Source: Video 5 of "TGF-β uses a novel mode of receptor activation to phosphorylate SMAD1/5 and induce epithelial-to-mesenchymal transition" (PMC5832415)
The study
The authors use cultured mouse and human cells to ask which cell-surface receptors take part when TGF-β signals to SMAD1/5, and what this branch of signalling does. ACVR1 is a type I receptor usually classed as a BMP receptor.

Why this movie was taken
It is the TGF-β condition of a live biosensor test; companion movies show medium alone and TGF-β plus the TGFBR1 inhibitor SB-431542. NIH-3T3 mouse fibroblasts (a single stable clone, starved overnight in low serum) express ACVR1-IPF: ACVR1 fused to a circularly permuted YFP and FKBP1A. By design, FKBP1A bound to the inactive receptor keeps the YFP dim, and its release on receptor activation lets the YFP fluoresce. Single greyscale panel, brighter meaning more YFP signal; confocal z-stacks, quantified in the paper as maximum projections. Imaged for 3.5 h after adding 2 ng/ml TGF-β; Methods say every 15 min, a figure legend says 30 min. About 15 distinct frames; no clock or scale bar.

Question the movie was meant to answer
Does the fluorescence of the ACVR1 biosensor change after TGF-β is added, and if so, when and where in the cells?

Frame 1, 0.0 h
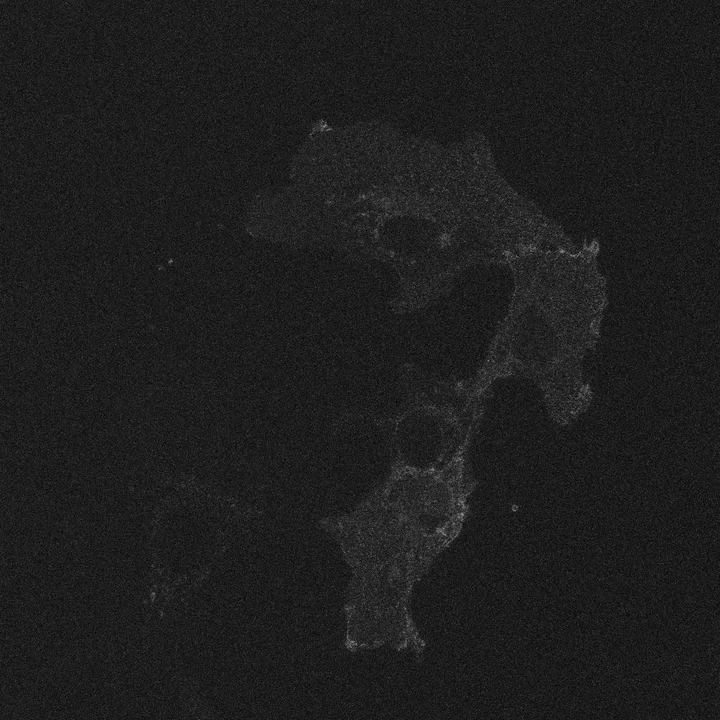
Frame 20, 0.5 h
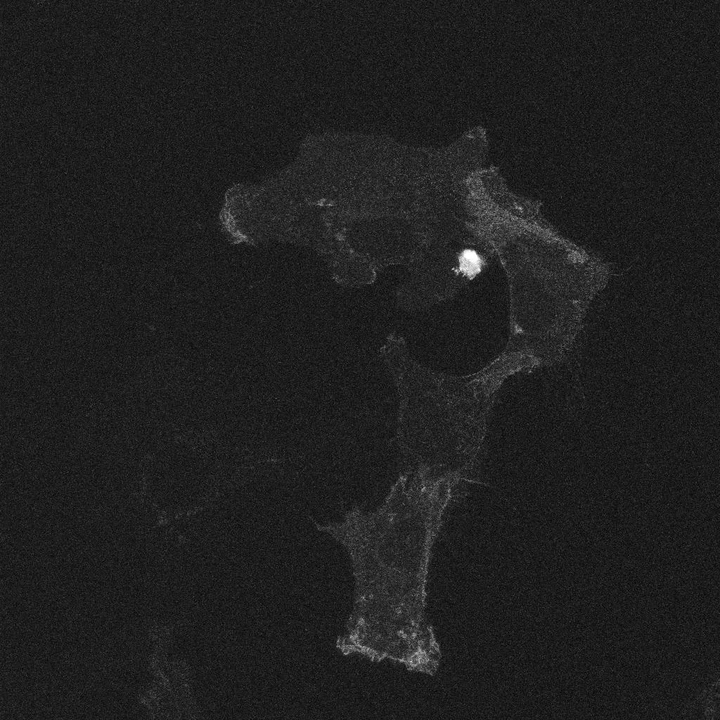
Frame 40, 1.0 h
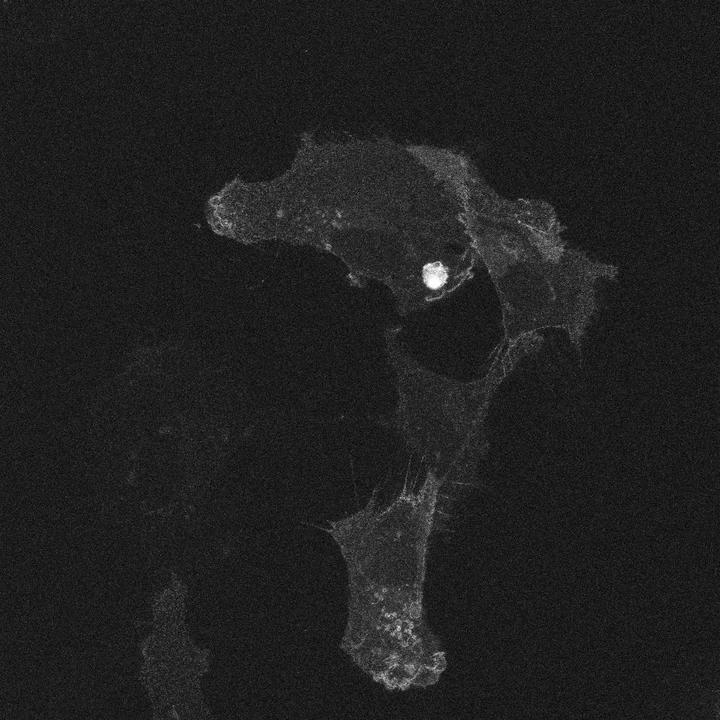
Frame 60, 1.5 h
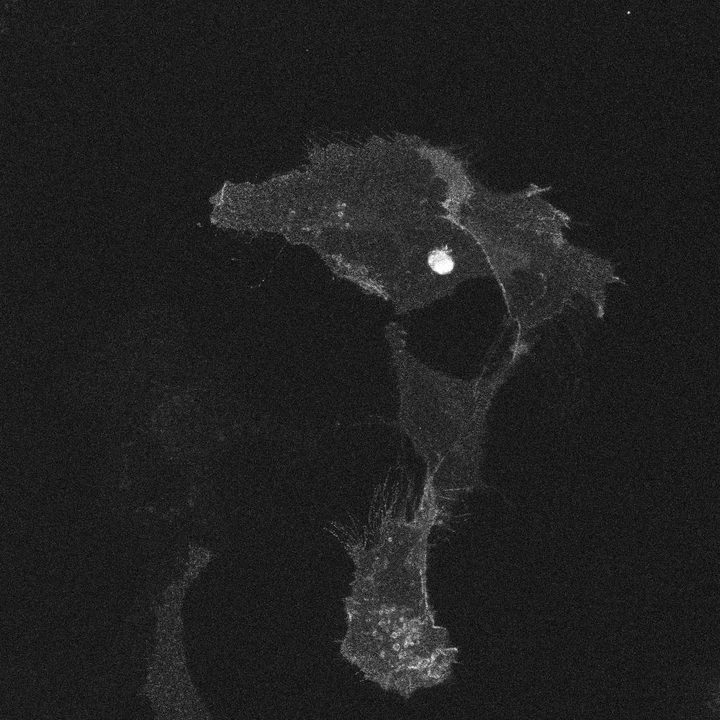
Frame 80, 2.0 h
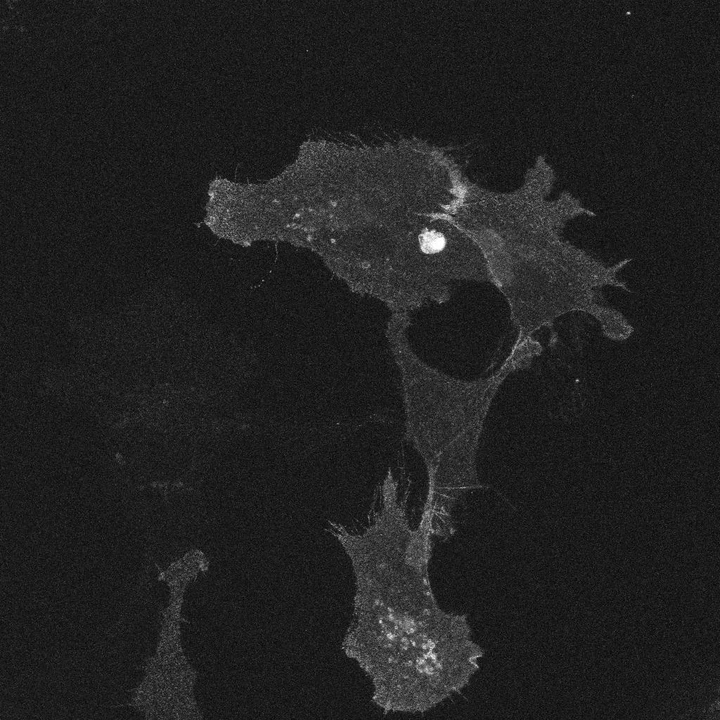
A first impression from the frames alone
The diffuse ACVR1 sensor gain does not slow down and may steepen, unlike simple unquenching of a fixed receptor pool. Seen: flat bodies of the best cells go from about 1.5 times their start at 0.5 h to 2 at 1.0 h, about 3.3 at 2.0 h and up to about 6 at 3.5 h, so the late half-hour increments are at least as large as the early ones. Established: receptor phosphorylation after ligand takes minutes, and in other work SMAD1/5 phosphorylation by TGF-β is usually transient, strongest around an hour. Inference: first-order FKBP1A release from a constant pool should decelerate. A rise that keeps going suggests a growing sensor pool, slow accumulation of released receptor that does not re-dock FKBP1A, autocrine amplification (for example by induced ligand), or progressive thickening. If it is activation, the sensor would integrate history rather than track current SMAD1/5 signalling. Medium-alone cells also rise, so part of the gain is ligand-independent.

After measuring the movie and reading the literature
Receptor sensor keeps brightening for 3.5 hours
In one field of TGF-β-treated mouse fibroblasts, the flat bodies of 3 of 3 measured cells kept brightening for 3.5 hours without levelling off, as the source paper already plots and discusses; cells given only medium also brightened without slowing in about half of the places measured, so the shape of the curve alone says little about receptor activation.

What cannot be settled comes first: why the signal rises. No movie has a late inhibitor, a ligand washout or a second fluorophore, and the medium-alone control comes out partly against reading the curve's shape as activation.

What is seen: in one TGF-β field, 4 of 4 flat patches in 3 of 3 named cells gain signal to the end without slowing, and in 3 of 4 the gain clearly steepens. The upper cell goes from 8.5 to 52.9 grey levels and the middle cell from 4.5 to 43.9. Position-free tiles temper this: 29 of 44 do not slow, the rest do, and the punctate bulb of the lowest cell slows plainly. Folds are insecure, because the start lies near the noise floor of a maximum projection; correcting for that gives about 1.7-4.3.

Controls share part of the pattern. In medium alone, 3 of 3 patches steepen, even after noise correction, but tiles split about evenly and the integrated curve is straight. Integrated gain is x4.6 with TGF-β, x3.6 in medium and x2.2 with the TGFBR1 inhibitor, which does slow. In MDCKII cells TGF-β gives a straight rise and medium slows, yet the inhibitor field rises almost as much as the TGF-β field. A sizeable ligand-independent component is therefore present in these example fields; spreading, focus settling and cpYFP sensitivity are untested causes. TGF-β still has the highest rate in 3T3, and the authors' three-field plots support a TGFBR1-dependent part.

The paper already contains the core. Its plot of this experiment rises to 210 min without plateau, and the Discussion infers continuous ACVR1 activation and contrasts it with transient SMAD1/5 phosphorylation. The same line's blot shows pSMAD1/5 up at 1 h and near baseline at 4 h, with no obvious several-fold rise in sensor protein; other lines are similar, apart from a more sustained BT-549. A large growth of the sensor pool is unlikely, by eye on one blot.

Two cautions remain. A released sensor that stays bright would give the same curve, and this is not excluded. The paper's panel F shows medium flat and inhibitor falling, whereas background-subtracted cells brighten in both movies; raw whole-field means follow the panel's order (+6.2, -0.1, -2.7) because background falls 2.7-4.0 levels. That background was not removed is my inference. Neither caution overturns the TGF-β effect.

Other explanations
(a) Growing sensor pool, about 15%: the GFP blot of this line shows no obvious several-fold rise at 1, 4 or 8 h of TGF-β (by eye, one blot, 1 h lane faint). Slow maturation or surface delivery stays open; cycloheximide untested, and the paper notes it also removes TGFBR1/2.
(b) Noise-floor compression by maximum projection: certainly able to inflate folds and steepening; sole cause about 10%, since simulations with 5-20 slices never give a plateau. Slice number unknown.
(c) Autocrine ligand, about 8%: in MDCKII at 24 h the TGF-β response was unaffected by Noggin. Not tested in 3T3; activin or autocrine TGF-β not excluded.
(d) Integrator, in which released sensor does not re-dock FKBP1A, about 25% that it contributes: fits pSMAD1/5 peaking at 1 h and falling by 4 h in the same line, but that fits equally the paper's reading of continued activation with SMAD1/5 dephosphorylated downstream. Untested.
(e) Thickening, focus settling, spreading: medium-alone cells look blurred at the start and detected cluster area rises 82k to 149k px, partly because brighter edges are easier to detect. Not separable in projections.
(f) pH or ion drift acting on cpYFP: the class is environment-sensitive; no measurement here.
(g) Slow recruitment of ACVR1: the 'must decelerate' argument assumes one fast first-order step, which the sensor design does not guarantee.

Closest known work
Nearest: PMC5832415 (source, opened): same non-plateau sensor rise and same mismatch with transient pSMAD1/5. Left as new: only the caution that medium-alone cells rise without clear slowing, and the untested integrator reading.
PMC1479810 (opened): TGF-β-induced SMAD1/5 phosphorylation in endothelial cells peaks at 45 min, gone by 3 h, prolonged by cycloheximide; Smad7/PP1α proposed to act at ALK1. Same transience; no receptor sensor, and the off switch is at the receptor.
PMC8280795 (opened): activin-induced pSMAD1/5 is transient and needs continuous ligand; no biosensor passage found.
PMC6747460 (opened): circularly permuted probes respond to acidity and ions; bears on drift only.
PMC9885706 (abstract only): removing FKBP12 raises ALK2 activity. Michel 2011 and Vizan 2013 are cited by the source but were not found, so not read.

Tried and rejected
Plateau in flat bodies: saturating fit worst in 4 of 4 patches. Noise-floor bias as sole cause: rejected by simulation, though it inflates folds; the N=10 and N=20 cases with noise SD 12 imply more background than seen. Strong acceleration of the whole cluster: only mild. Steepening unique to TGF-β: rejected by 3 of 3 medium patches, but tiles support steepening more with TGF-β (31 of 44) than medium (33 of 64) or SB (9 of 20). Brightness rescaling upward: background falls in all three 3T3 movies by 2.7, 4.0 and 3.7 levels. Discarded: right-cell patch (moved), and the SB 'lower body' patch, which the cell left after 2.75 h. Saturated debris excluded or capped.

